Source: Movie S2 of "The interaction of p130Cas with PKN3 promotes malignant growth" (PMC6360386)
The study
The authors test whether PKN3, a Ser/Thr kinase, works together with p130Cas, using binding assays, live imaging, and growth and invasion tests in mouse embryonic fibroblasts (MEFs) and cancer cells.

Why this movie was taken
It is part of the live imaging of where PKN3 variants sit in MEFs. The cells are transfected with GFP-PKN3 mPR, a mouse PKN3 whose central polyproline motif is mutated (PPPKPPRL to PAPSAPRL), designed to abolish binding to p130Cas, and with mCherry-LifeAct (mCherry-LA), which marks filamentous actin. Three panels: left, GFP-PKN3 mPR (grey); middle, mCherry-LA (grey); right, merge, GFP green and mCherry red. Confocal microscopy, 63x oil objective, 37 °C, fibronectin-coated glass. The first and last frames appear to show different cells, so the file may join more than one recording; this is not stated. The exact MEF line, the frame interval and the length of the yellow scale bar are not given for this movie.

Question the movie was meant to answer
How is GFP-PKN3 mPR distributed in the living cell over time, compared with actin, including in lamellipodia?

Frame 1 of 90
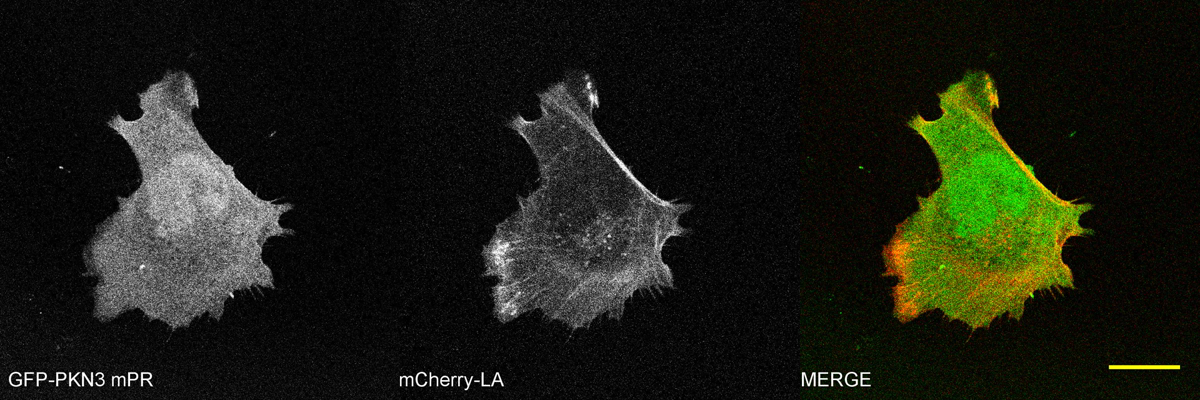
This mouse fibroblast is spread on fibronectin, gripping it through integrin adhesions. In fibroblasts generally, Rac and Arp2/3 drive branched actin that pushes lamellipodia forward, while Rho-driven myosin contracts bundled filaments. p130Cas is an adhesion scaffold whose SH3 domain binds polyproline motifs, and PKN3 is a Rho-effector kinase. With its polyproline motif mutated, PKN3 mPR should no longer dock on p130Cas, so the movie asks whether the kinase can still gather at active, actin-rich edges.

At the start the cell is well spread but has no single clear front. LifeAct is concentrated in patches along one side of the broad end, probably lamellipodia or ruffles, with thin fibres running inward from them. A thick actin bundle lines one long edge, probably under tension, and the concave margins between pointed corners suggest contraction between anchored sites. The short spikes could be filopodia or retraction fibres; one frame cannot tell.

PKN3 mPR fills the cytoplasm diffusely and is brighter over the rounded central region where LifeAct is low, most likely the nucleus. It is not visibly enriched in the actin-rich patches, where LifeAct dominates the merge. Weak overlap along the thick bundle may simply reflect cytoplasm there. Without wild-type PKN3 alongside, this distribution cannot yet be blamed on lost p130Cas binding.

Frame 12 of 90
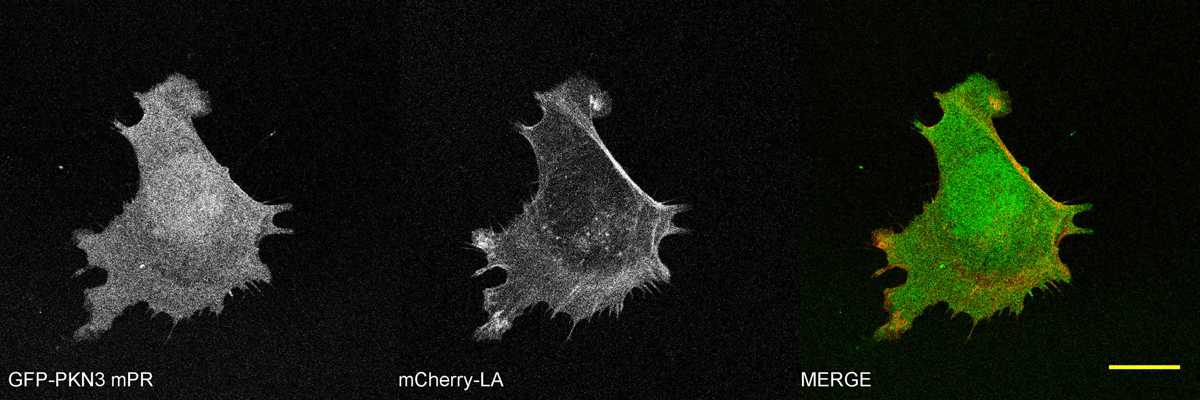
The fibroblast is remodelling its actin-rich broad side: protrusion continues at two sites while the edge between them pulls back. The single front splits into two lobes whose tips creep outward as the notch between them deepens. Late in the interval the upper lobe narrows, leaving a thin LifeAct-positive process in the notch, probably a retraction fibre still held by an adhesion. Local branched-actin assembly competing with contraction or adhesion loss could explain this, though neither is measured here. The narrow end also spreads sideways into a rounded lobe with a LifeAct focus. The thick bundle and most spikes on the opposite margin persist, so the rest of the cell stays anchored.

PKN3 mPR enters these lobes but shows no clear rim enrichment, even where LifeAct concentrates, as expected for diffuse cytoplasmic filling. It remains brightest over the presumed nucleus. The border of this region toward the narrow end has kept both its place and its contrast, about 30% brighter than the cytoplasm of the neck, so the nucleus is staying put while the edge remodels.

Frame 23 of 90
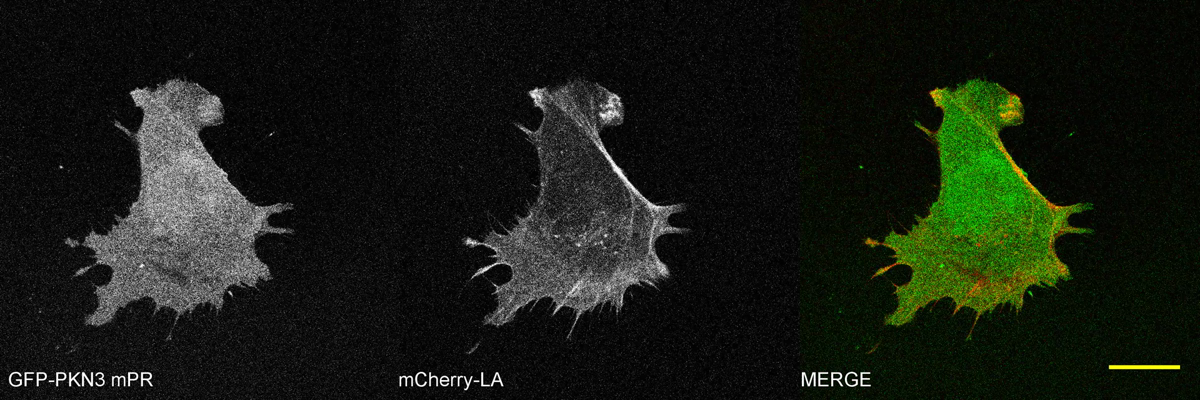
The fibroblast is shifting its actin activity from the broad side to the narrow end. On the broad side the two lobes lose their LifeAct patches and draw back: the upper one collapses into thin processes, one with a small bulb at its tip, and the lower one shortens, leaving a faint strand beyond it. These are probably retraction fibres held by adhesions that outlast the withdrawn protrusion. At the narrow end the rounded lobe first widens, then its LifeAct focus broadens into bright folds, probably a ruffle, and a second patch appears at the opposite corner. The corner just below thins to a fibre as its margin straightens. The thick edge bundle persists, and short fibres near the broad base become more distinct, consistent with sustained contractility.

PKN3 mPR still fills the cytoplasm without a sharp rim. Its modest overlap with LifeAct in the new patches could be thicker, folded cytoplasm, though weak recruitment cannot be excluded. Along the thick bundle and the short basal fibres it is hardly brighter than in the cytoplasm beside them, which argues against general F-actin binding. A dark PKN3 mPR streak lies just inside the inner ends of the basal fibres rather than on them, so it more likely marks thin cytoplasm or an organelle that excludes the protein.

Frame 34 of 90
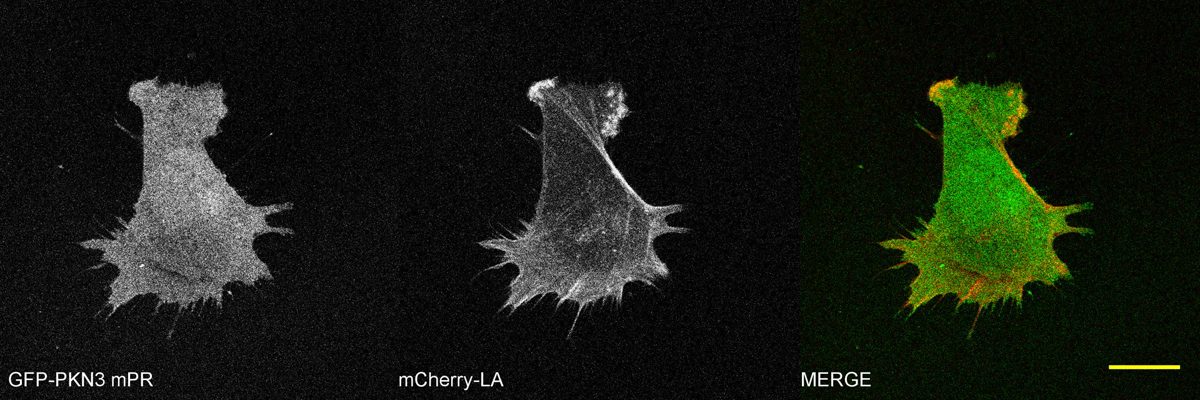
The fibroblast keeps ruffling at its narrow end while its old broad front continues to withdraw, so actin activity is still shifting rather than settling into one stable lamellipodium. One narrow-end corner swells into a compact, LifeAct-rich lobe. On the other side, the smooth lobe first extends, then breaks into a ragged margin with several actin patches, probably folding ruffles with little net advance. On the broad side, the bulb-tipped process gives way to a tapered, cytoplasm-filled projection among thin spikes, then shortens. This suggests brief refilling along a retraction fibre before renewed withdrawal. The lower lobe also shortens, while the thick edge bundle and basal fibres persist, consistent with continuing tension and anchorage.

PKN3 mPR remains mostly diffuse. It is visible in both actin-rich corners, slightly brighter in the compact one, but forms no distinct rim. Thicker, folded cytoplasm could explain that overlap, so it does not establish recruitment. The presumed nucleus keeps its rounded border toward the narrow end. Its contrast drops somewhat late in the interval as a diffuse glow appears beside it, probably a perinuclear pool or thicker cytoplasm entering focus.

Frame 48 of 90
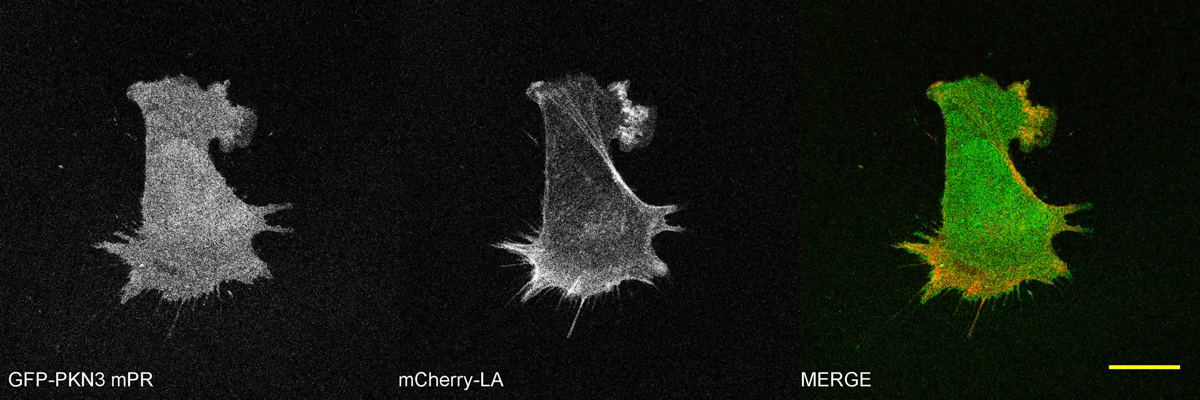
The fibroblast now turns ruffling into net protrusion at one narrow-end corner. Its ragged margin pushes sideways into a rounded lobe, and a thin sheet with weak LifeAct extends beyond the bright patches. These patches are probably folds or ruffles sitting behind a new lamellipodial edge. The opposite corner, compact and LifeAct-rich before, dims and flattens, so protrusion is favouring one side. Thin fibres fanning from that corner into the thick edge bundle persist, probably carrying tension across the neck.

On the broad side, the corner and base margin draw in slightly and become richer in LifeAct. Actin compacted by contraction could explain this, as could new assembly.

PKN3 mPR enters the new sheet, showing that the protein can reach a protruding edge, but it forms no distinct rim. It does not rise clearly with LifeAct at the broad base either, again arguing against general F-actin binding. The rounded border of its bright central region now starts to move toward the narrow end, so the nucleus is probably shifting toward the protruding side. The bright region is broad enough to include thick perinuclear cytoplasm as well, so the two could be moving together.

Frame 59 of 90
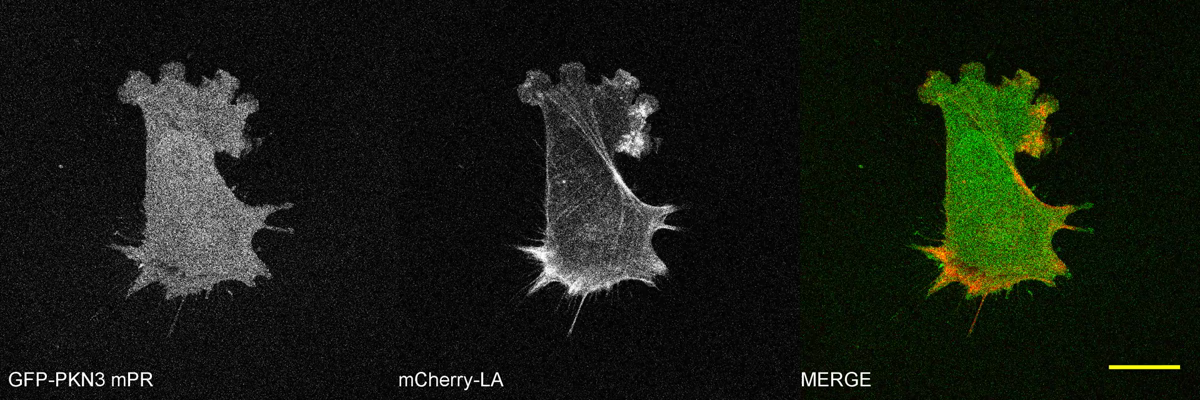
The fibroblast spreads protrusion across its whole narrow end, but as separate lobes rather than one continuous lamellipodium. The flattened corner pushes out again into a rounded lobe, a second grows beside it from the end margin, and the ruffling side splits into smaller lobes. The notches between them stay behind while the tips advance, suggesting local actin assembly between stretches held by adhesion or tension. Their gradual growth and LifeAct-marked margins favour small lamellipodia, although blebs are not excluded. Meanwhile the thin side sheet noted earlier mostly withdraws or folds back into the LifeAct-rich patches, so the one-sided advance was short-lived.

The broad base draws in slightly as oblique fibres across the cell body become clearer, consistent with contractile tension, though a small focus change could also reveal them.

PKN3 mPR fills the new lobes, including the one with weak LifeAct, without a distinct rim. Its entry therefore looks like cytoplasmic filling rather than recruitment with actin.

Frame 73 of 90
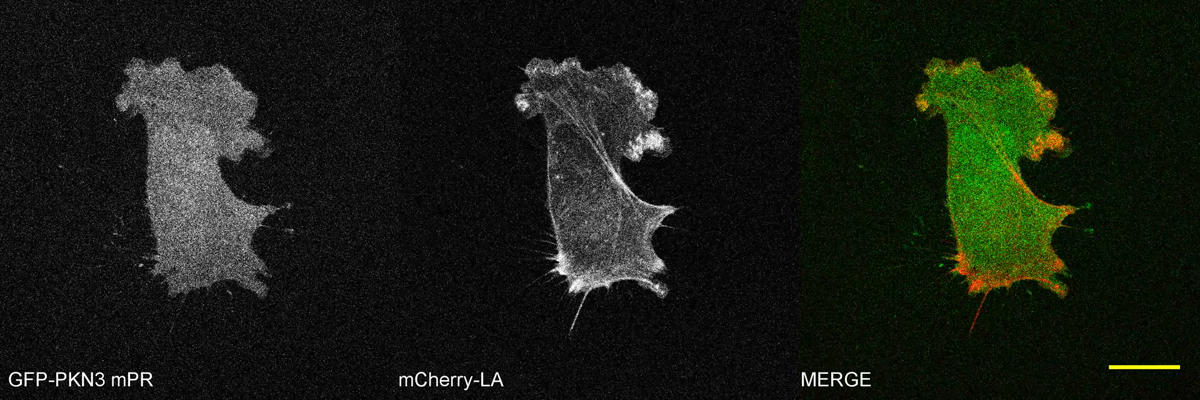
The fibroblast is knitting its separate narrow-end lobes into a broader protrusive front while its rear corner lets go. The notches between the ruffling-side lobes largely fill in, producing a wider sheet with LifeAct patches nearer its margin. This suggests that actin assembly has spread into the lagging stretches. The lowest ruffle remains separate but pushes outward, and the opposite corner gains a compact LifeAct focus late, so the front is still uneven.

On the broad base, the wedge-shaped, actin-rich corner collapses early into thin fibres, probably after its adhesion weakened under tension, and the base loses over a quarter of its width. The base corner on the other side instead rounds out into a small lobe. The thick edge bundle persists, while the oblique body fibres become fainter, through disassembly or a focus shift.

PKN3 mPR fills the merged sheet without a clear rim. The border of its bright central region keeps advancing toward the narrow end, so the nucleus or thick cell body is probably following the new front; a diffuse glow behind that border comes and goes. PKN3 mPR also marks the tips of retraction fibres beyond the withdrawn corner, where LifeAct is weak, probably as trapped cytoplasm or membrane. The brightest isolated spot there is different: it has sat at that exact place, beneath the cell, since the first frame, so the retreating margin has merely uncovered something fixed to the substrate.

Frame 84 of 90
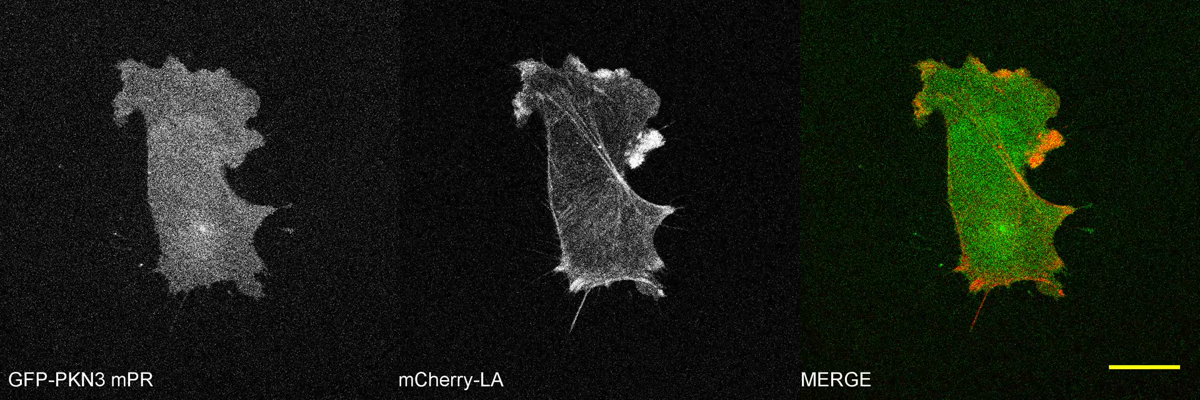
The fibroblast keeps its narrow-end front but moves actin assembly around within it. LifeAct patches fade from the ruffling side as that margin smooths into a rounded, weakly labelled lobe, while new patches build along the end margin. The separate lowest ruffle loses its thin outer fringe and condenses into a compact, LifeAct-rich mass, probably a lamellipodium folding back on itself. The opposite corner first elongates, then becomes ragged. The broad base changes little beyond losing spikes and LifeAct at one corner. Fine oblique body fibres reappear, so their earlier fading is better read as a focus shift or brief turnover than lasting disassembly.

PKN3 mPR does not rise in proportion to LifeAct in the condensed ruffle and forms no rim on the smooth lobe, again fitting cytoplasmic filling. A bright PKN3 mPR spot with a diffuse halo appears late in the broad half, without matching LifeAct. It could be a perinuclear or vesicular pool entering focus, or an optical reflection; its brief appearance does not establish recruitment.

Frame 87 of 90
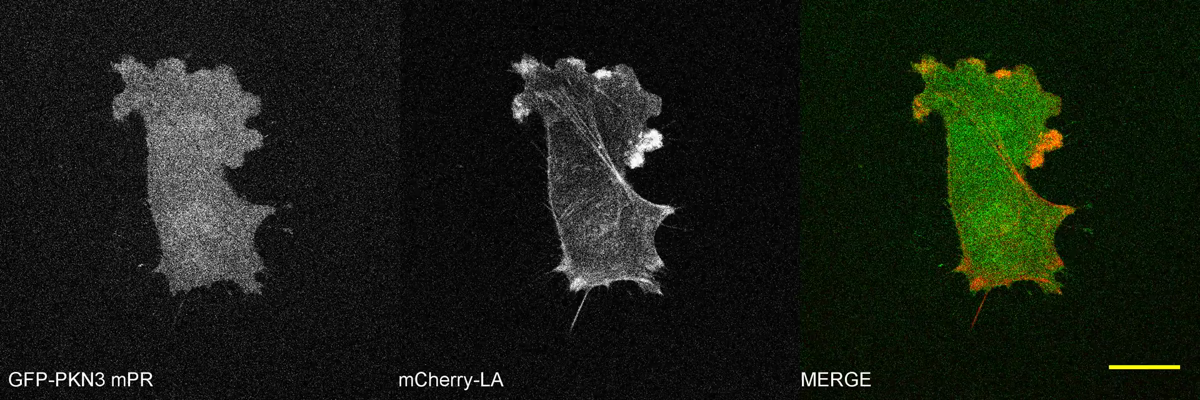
The fibroblast holds its narrow-end front and only reshapes its margin. The shoulder of the weakly LifeAct-labelled sheet draws in while a rounded lobe stays out beside it, and a pointed bump on the end margin becomes a broader lobe bordered by a notch. The front's area and overall lobing hardly change, so these are local adjustments rather than a break-up of the merged sheet. LifeAct contracts from an extended band along the end margin into smaller patches. Local actin turnover, with some stretches held out by adhesion and others pulled back, would explain this. The compact ruffle stays LifeAct-rich, and the thick edge bundle persists, so tension across the neck is probably maintained.

PKN3 mPR fills the reshaped lobes evenly and again forms no rim. Its bright central spot has gone, leaving only a broad, faint brightening, so the spot was a passing pool, focus effect or reflection rather than stable accumulation. Nearer the front, the bright cell-body region still ends in a recognisable border, now closer to the narrow end. Faint PKN3 mPR remains beyond the withdrawn corner, fitting material left on retraction fibres, beside the brighter spot that is fixed to the substrate.

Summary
This fibroblast moves by balancing actin-driven protrusion against contractile tension and adhesion to fibronectin. One continuously reshaping cell is shown. The 90 file frames hold only 25 different images, each repeated three or four times, so frame numbers give order but no true speed. At frame 1, LifeAct-rich patches mark an active margin on the broad side. By frame 12 that margin splits into lobes, and by frame 23 it withdraws, leaving thin processes, probably retraction fibres. Actin activity meanwhile builds at the narrow end, which ruffles by frame 34, pushes out a thin sheet by 48 and forms several lobes by 59. These partly merge by 73, and the wider front then persists with small changes of outline. The broad base shrinks to about half its width by the end, with the sharpest loss as a corner collapses between frames 59 and 73. The presumed nucleus or thick cell body follows late, its border moving about 0.6 scale-bar lengths toward the narrow end, mostly after frame 34. A thick bundle along the neck persists, consistent with sustained tension. The cell thus reverses its main protrusive side without one smooth, stable lamellipodium. PKN3 mPR stays largely diffuse, entering protrusions as they form and leaving as they withdraw.

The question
GFP-PKN3 mPR is mostly diffuse in the cytoplasm, with a brighter central region that is probably nuclear. It enters lamellipodia-like sheets and lobes but forms no distinct rim. Along the edge bundle, where LifeAct is 2.5 to 4 times that of the adjacent cytoplasm, PKN3 mPR is not raised. In the dense narrow-end ruffles it is raised by only about 10–20% where LifeAct is about threefold higher, as thicker cytoplasm would give. In the outer band of the cell its intensity is almost unrelated to LifeAct (correlation 0.03–0.20). In the companion movie of wild-type PKN3 the same measure gives 0.77–0.82, and wild-type PKN3 visibly lines the LifeAct-rich edges. The movie therefore answers the distribution question fairly well, and the contrast fits lost p130Cas-dependent recruitment. It does not prove it: this is one cell per variant, cell shape and thickness differ, and weak recruitment could be hidden by noise. Cell GFP also falls by roughly a quarter while its background rises, so late frames are less sensitive. More cells at matched expression, plus p130Cas-null cells carrying wild-type PKN3, would test it.

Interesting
First, protrusion shifts from the broad side to the narrow end (frames 1–48), and the cell body follows. Withdrawal on one side may free actin or membrane for the other, or Rac activity may move. I am confident of the shift, not its cause. Rac and Rho biosensors, with local photoactivation of Rac, could test this.

Second, the central PKN3 mPR region keeps its border throughout: about 1.3 times the neck cytoplasm at frame 1 and still 1.2 times at frame 87. Its fading is thus mostly general dimming, and nuclear export is not supported, though the small loss of contrast leaves a minor change possible. Separate diffuse glows (frames 41–44, 62–69 and 84) come and go behind that border, and could be perinuclear pools passing through focus or reflections. A nuclear marker and z-stacks would help.

Third, the PKN3 mPR beyond the withdrawn corner has two origins. The brightest spot keeps one position from frame 1 onward, first beneath the cell and then exposed, without LifeAct, so it is probably substrate-bound material, even debris. Fainter spots appear at the tips of earlier retraction fibres, a known site of migrasome formation in other cells (PMC10397319), but trapped cytoplasm is equally possible. Confidence is high for the fixed spot's position and low for what the fainter spots are. Membrane and tetraspanin markers, compared with free GFP, could separate these.

